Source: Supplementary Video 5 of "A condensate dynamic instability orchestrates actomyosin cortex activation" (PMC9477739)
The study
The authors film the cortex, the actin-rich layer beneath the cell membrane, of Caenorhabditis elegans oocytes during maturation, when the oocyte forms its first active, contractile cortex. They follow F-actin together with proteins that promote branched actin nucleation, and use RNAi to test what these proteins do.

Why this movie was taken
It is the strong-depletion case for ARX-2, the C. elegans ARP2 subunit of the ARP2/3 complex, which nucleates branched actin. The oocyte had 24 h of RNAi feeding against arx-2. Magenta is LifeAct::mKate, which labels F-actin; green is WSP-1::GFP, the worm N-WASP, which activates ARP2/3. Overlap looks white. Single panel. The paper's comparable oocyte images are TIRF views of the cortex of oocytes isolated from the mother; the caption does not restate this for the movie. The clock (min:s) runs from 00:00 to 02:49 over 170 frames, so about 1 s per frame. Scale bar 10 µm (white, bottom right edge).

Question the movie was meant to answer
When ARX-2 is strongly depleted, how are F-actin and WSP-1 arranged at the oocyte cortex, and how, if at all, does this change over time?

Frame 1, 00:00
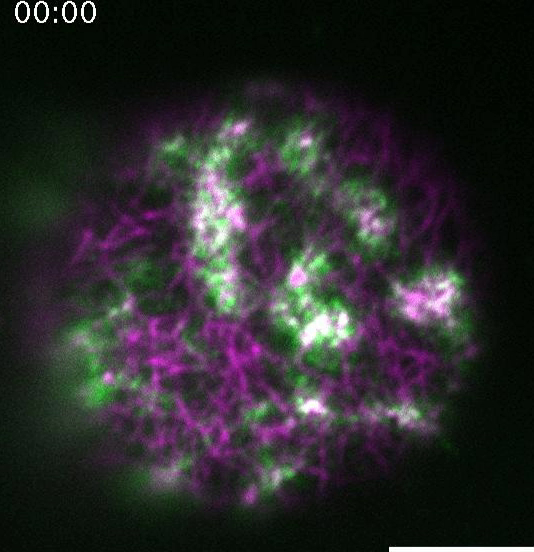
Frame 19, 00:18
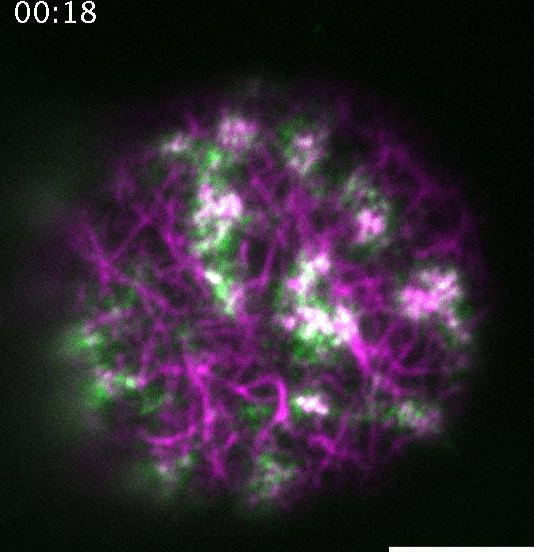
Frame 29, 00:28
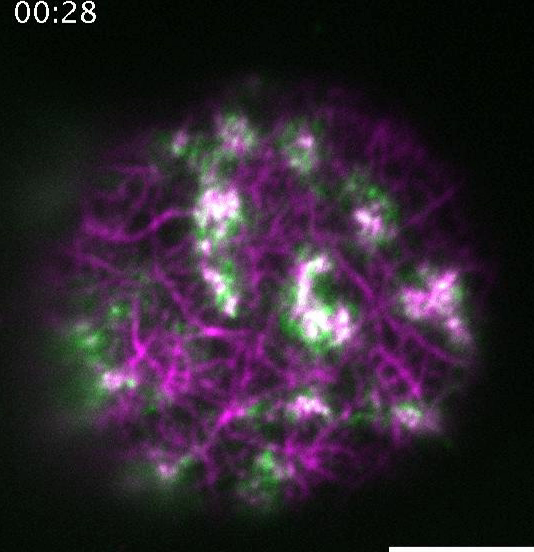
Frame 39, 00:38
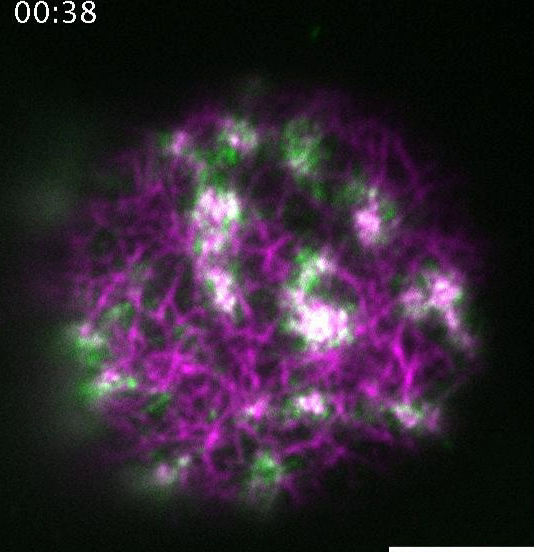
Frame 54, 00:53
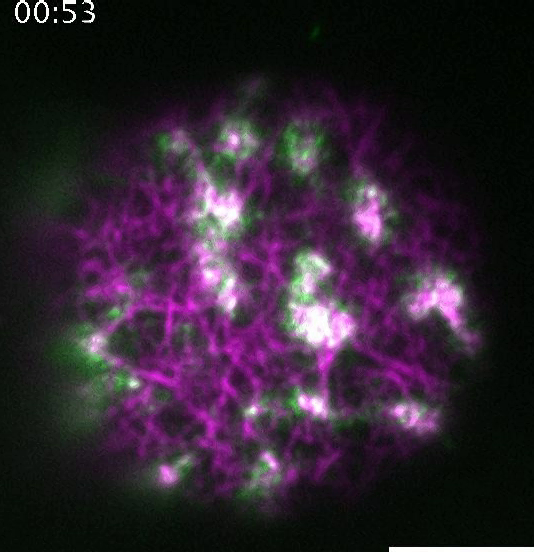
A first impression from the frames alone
WSP-1 seems to be lost first where F-actin is sparse, and kept where F-actin is dense. Seen: at 00:00-00:09 a diffuse, actin-poor WSP-1 area several micrometres across lies left of the long band. It has largely faded by 00:14-00:18 with no visible dense actin burst there, and only mesh filaments then cross it. The actin-poor WSP-1 apron under the central patch also shrinks between 00:00 and about 00:43, while actin-rich cores stay. Established: in normal oocytes, branched actin build-up precedes WSP-1 loss. Inference: under ARX-2 depletion the sign may be partly reversed, with residual actin or the proteins bound to it holding WSP-1 in place, so that bare WSP-1 is the less stable state. The notes treat the early loss of area only as the patches drawing in and say that loss of a large domain is never seen. Membrane moving away from the imaged layer, or early bleaching of dim signal, could look similar. Some actin-poor areas, such as the hook's arm at 01:22, do last for many seconds, so the effect would be a bias and not a rule.

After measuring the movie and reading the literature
Sparse actin does not mark WSP-1 loss
In one worm oocyte with little ARX-2, areas of WSP-1 with little actin seem to vanish first, but overall they dim no more than equally bright areas with more actin, and single patches disagree with one another.

What could not be tested comes first: there is one strongly depleted oocyte, no membrane marker, no acute drug and no raw data.

WSP-1 (worm N-WASP) drives branched actin through ARP2/3. In normal oocytes it gathers in short-lived condensates, recruits F-actin, and is lost as F-actin builds up (paper). The first reader saw the reverse under strong ARX-2 depletion: bare WSP-1 fading first, actin-rich cores staying.

The impression is understandable. The diffuse area left of the band is dim, actin-poor and greener at 00:00-00:09 than later. But its green falls to 0.83 by about 18 s and levels off. Among samples of equal starting green it sits at the 43rd percentile at 15 s and the 72nd at 44 s. Red there rises from 51 to 74 as filaments cross, so it mainly changes hue on a dimming background. Bleaching, haze and focus cannot be separated.

The apron below the central patch does partly retreat: one spot falls to 0.62 against a matched 0.86. F-actin roughly doubles there as WSP-1 falls, although the fall starts before the main rise. It is not a clean case for either reading.

The proposed test gives nothing general. With edge and local-intensity controls, the 10 s slope is -0.002 [-0.018, 0.015]. By patch, 6 of 10 slopes are positive and 4 negative, with three intervals on each side of zero; for the early frames alone, 7 of 10 are positive, the long band most clearly. Bright patches at 20 s lean towards the claim (0.038 [-0.001, 0.078]); dim pixels lean against it.

The measurement can find an effect. In the unperturbed oocyte it recovers the published F-actin-dependent loss at 42 of 42 start times, against 9 of 20 here. It survives blurring and an overlay of this movie's actin, and scaling to the lower turnover here predicts -0.064, outside the measured interval.

The paper does not measure this: it says coefficients cannot be determined for strong depletion and shows persistent patches. PMC11648614 found that actin limits N-WASP condensates and that they are slightly larger without Arp2/3, so weaker feedback would not surprise.

Verdict: the fading is partly there; a consistent bias towards losing bare WSP-1 is not. The near-zero average may mean that F-actin has lost its power to remove WSP-1, or that patches differ and cancel. Cause and mechanism are untested. Raw movies of several strongly depleted oocytes, with a membrane marker, would decide.

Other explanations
1) F-actin or bound proteins hold WSP-1 in place (reader's reading). For: bright patches +0.038 at 20 s (touches zero), 3 of 10 patches with intervals above zero, the long band early. Against: as many patches below zero, dim pixels slightly opposite, pooled slope near zero; actin relates more to PAST than future WSP-1 in bright patches (0.070 versus 0.024). About 10%, and then only locally.
2) Normal F-actin-dependent loss persists. For: apron, 3 of 10 patches below zero, dim pixels, last third of the movie (-0.028 [-0.052, -0.005]). Against: pooled slope near zero. About 10% as a weak or local effect.
3) Membrane leaving the imaged layer: out-of-focus haze also fell 35 to 29, but red does not fall with green. Not excluded for part of the dimming.
4) Near-zero slope is dilution or low turnover. Blurring the control and overlaying this movie's actin still gives -0.23, r = -0.125. Scaling the control slope to this movie's smaller WSP-1 changes predicts -0.064, outside [-0.018, 0.015]. A weaker effect, or opposite effects cancelling between patches, is not excluded.

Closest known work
Nearest: PMC9477739 (source, opened): same oocytes and proteins; F-actin promotes WSP-1 loss while condensates are dynamic; strong depletion described as persistent patches only. Then PMC11648614 (opened): reconstituted WSP-1/N-WASP condensates are limited by actin and are slightly larger without Arp2/3 (0.6 versus 0.4 um), which its authors read as branched-network feedback while not excluding other Arp2/3 effects. What is left as new: only a pixel-level measure in one strongly depleted oocyte, near zero where control is negative. PMC3762362 (abstract only): WASP detaches from Arp2/3 before daughter filament growth. PMC6624021 (abstract only): Nck and N-WASP link LAT condensates to actin; co-movement, not survival.

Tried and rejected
Block comparison and uncontrolled quintiles gave a 1-4% advantage to actin-rich bright pixels; it largely vanished with edge and local-intensity controls. Regression sharing a baseline frame gave +0.025 +/- 0.016 at 10 s, and for early bright pixels +0.055 +/- 0.012 at 20 s from 4 overlapping starts; replaced by independent baselines. Actin from after the interval correlates with WSP-1 change: later co-enrichment, not protection. Excluding saturated red and finer smoothing did not change the result. Moderate RNAi at 20 s too noisy.

